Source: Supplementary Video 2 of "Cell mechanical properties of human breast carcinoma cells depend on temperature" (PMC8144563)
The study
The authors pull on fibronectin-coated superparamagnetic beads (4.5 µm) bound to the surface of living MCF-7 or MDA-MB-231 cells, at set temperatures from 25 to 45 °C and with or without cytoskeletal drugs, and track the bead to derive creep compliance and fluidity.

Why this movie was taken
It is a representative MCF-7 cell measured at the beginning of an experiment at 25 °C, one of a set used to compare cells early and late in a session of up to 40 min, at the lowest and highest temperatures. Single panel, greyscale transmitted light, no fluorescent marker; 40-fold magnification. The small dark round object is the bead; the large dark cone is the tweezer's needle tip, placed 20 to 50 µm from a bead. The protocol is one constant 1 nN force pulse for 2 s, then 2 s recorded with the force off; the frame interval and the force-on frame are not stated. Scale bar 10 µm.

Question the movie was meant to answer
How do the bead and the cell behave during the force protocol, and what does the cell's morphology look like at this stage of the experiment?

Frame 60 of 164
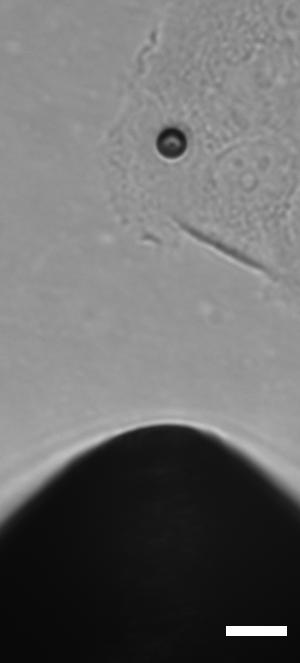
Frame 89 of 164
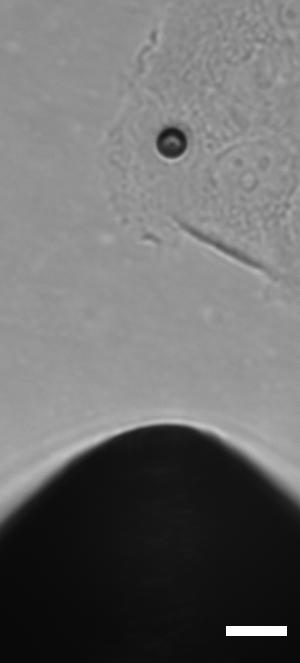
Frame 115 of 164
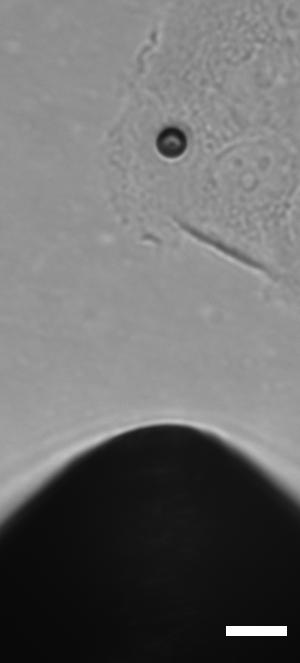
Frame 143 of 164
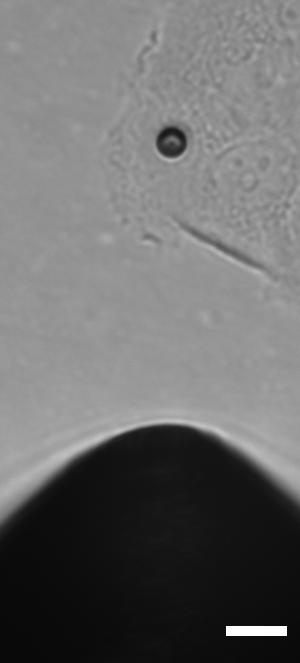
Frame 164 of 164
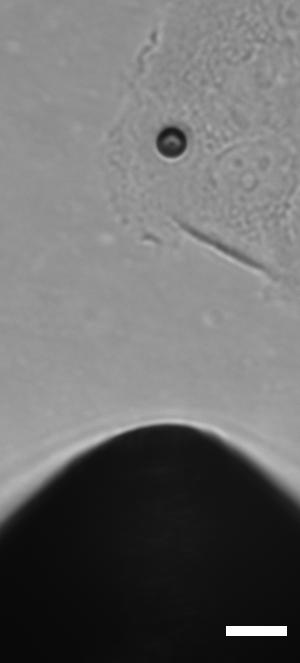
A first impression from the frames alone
Recoil begins as a linear creep law predicts, then stops early. The notes give about 0.17 µm after 5 loaded frames, 0.38 µm after 26 and 0.52 µm after 48. Those three points fit a power law with exponent near 0.5. A linear material with that law, unloaded after frame 82, should sit near 0.43 µm at frame 84 and 0.36 µm at frame 89, matching the roughly 0.42 and 0.36 µm measured. The same law then predicts about 0.24 µm at frame 115, 0.20 at 143 and 0.18 at 164, but the bead stays at 0.30, 0.29 and 0.28 µm. So incomplete recovery may not all be plastic flow during the pull. Part follows from slow linear memory, and an extra offset of about 0.1 µm appears only in late recovery. Possible causes are crosslinkers rebinding and locking the network, adhesions maturing around the bead, or bead rolling or slip that cannot reverse. The prediction rests on rounded values: the local creep rates in the notes (9 falling to 7 nm per frame) are slightly too fast for the quoted displacements.

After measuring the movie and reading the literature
Pulled bead only half returns, as expected
A magnetic bead pulled about half a micrometre on one breast cancer cell springs about halfway back and then crawls; its apparent early stop appears only when the pull is described by a single power law, because in this cell a power law plus ordinary viscous flow predicts the whole return.

Does the bead first return as a linear material should and then stop short, so that something must lock the cell late in recovery? Four things needed for a full answer cannot be had here: a force record, the frame interval, a repeat pulse and a longer recovery. This is one pulse on one cell.

What is seen is solid. After jitter removal the bead creeps about 501 nm towards the needle, recoils to 366 nm by frame 89 and is at 256 nm at frame 164. About half is not recovered. The nucleus and edge line move only 10-20 nm.

A single power law fitted to the pull forecasts 203 nm, so there is an excess, but of about 50 nm (40-80), not 100. The early match is looser than claimed: the bead is first 15 nm below the forecast, crosses it near frame 100, then rises above. It is still returning at 0.7 nm per frame when the movie ends.

That crossing is what a wrong creep law gives. Adding steady viscous flow, still linear, brings the exponent near the paper's average and puts the late recovery inside the forecast band. I then tested an explicit late offset directly. It fits fairly well (5.9 nm) but flow does better with one parameter fewer (5.1 nm). Trained on the first 20 recovery frames, flow predicts the rest to 8 nm, the late offset to 15 and proportional plasticity to 40; simulated late-offset traces never favoured flow this strongly in 40 runs. No late event is needed in this cell. What flows, cytoskeletal bonds or the bead's attachment, is untested.

The explanation does not generalise. All 5 of 5 other movies end above a single power law, but flow is clearly the best model in none: V3, V4 and uncorrected V6 are about tied, plasticity wins in V1, and in V8 every model fits poorly. In V1 and V8 the excess starts at once, which also speaks against a late lock. In V6, subtracting cell drift favours the late offset, leaving that cell undecided. Within this movie, flow residuals remain correlated and loading alone hardly separates the models.

The paper plots partial recovery in Figs 2 and 3 but did not fit it; Figs 1, 4, 5 and S1 add no recovery data. The same laboratory's 2020 paper already reports partial recovery of these cells after the same pulse, and power-law superposition with a plastic term is established. The half-return is real and ordinary; late locking is not supported.

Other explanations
1. Proportional plastic deformation (Bonakdar form), about 0.10 here. For: clearly better than flow in V1 (BIC 612 against 709) and better in V8. Against: much worse in this movie in fit and held-out prediction.
2. A process confined to late recovery (rebinding, adhesion locking), about 0.08. For: an explicit late offset of 95 nm with a 59-frame time constant does fit this trace fairly well (rms 5.9), wins in V6 if cell drift is subtracted, and is about tied in V3, V4 and raw V6; in V8 it wins but with a 2-frame time constant, so not a late event. Against: it has one more parameter than flow, fits worse, predicts held-out frames worse, and fails the simulation test.
3. Time base, about 0.05 as main cause. If recovery frames were 0.585 times the loaded interval, the single-law late excess would fall to 4-9 nm but the early misfit would grow to -41 nm. The flow model fits at every interval tried (rms 4.9-6.9). Jitter spectra shift between phases and are no reliable clock.
4. Residual needle magnetisation or imperfect force control, about 0.10. Not testable; the sharp onset and recoil do not exclude a small residual force.
5. Drift or tracking artefact, below 0.02 for the half-return: nucleus and line move only about 10-20 nm and trackers agree within about 14 nm.

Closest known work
Nearest: PMC7417586 (opened, passages read). Same group, tweezer type, bead size, force, pulse and MCF-7 cells. It states 'after the application of a single force pulse, cells recovered only partially', discusses permanent plastic deformation with bond rupture, and uses power-law superposition on relaxation of collagen gels, finding incomplete recovery. Differs: 37 °C, and no superposition residual for a single MCF-7 trace in the passages read.
PMC8061695 (opened, passages read): review giving the Bonakdar 2016 equations, power-law superposition plus a plastic compliance, for a bead on a fibroblast. The original was not opened.
PMC11935143 (opened, passages read): fits the same equation to beads on adherent cells and needs a plastic term, positive or negative. Differs: acoustic force.
Left as new: only a model comparison on one trace; not a new biological result.

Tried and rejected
Needle interior as drift reference: 30 nm noise in a near-black patch. Power law plus instantaneous elastic jump: halves the excess to about 27 nm, but onset runs to its bound. Jitter spectrum as frame clock: inconclusive. Model-free implied creep curve under linearity: 537 rising to 775 nm, implied slopes 4.4 then 6.2 nm/frame against 6.0-6.5 at the end of loading; roughly straight, with a slight upturn that a strictly concave linear law would not give, too small to decide. V6 and V8 results depend on whether cell drift is subtracted (V6: flow 487 and late offset 487 raw, 574 and 400 subtracted). V3 has 13 loaded frames, too few to rank models. Single-law fits often hit timing bounds, so their BIC is only indicative. Three scripts failed and were redone or completed.

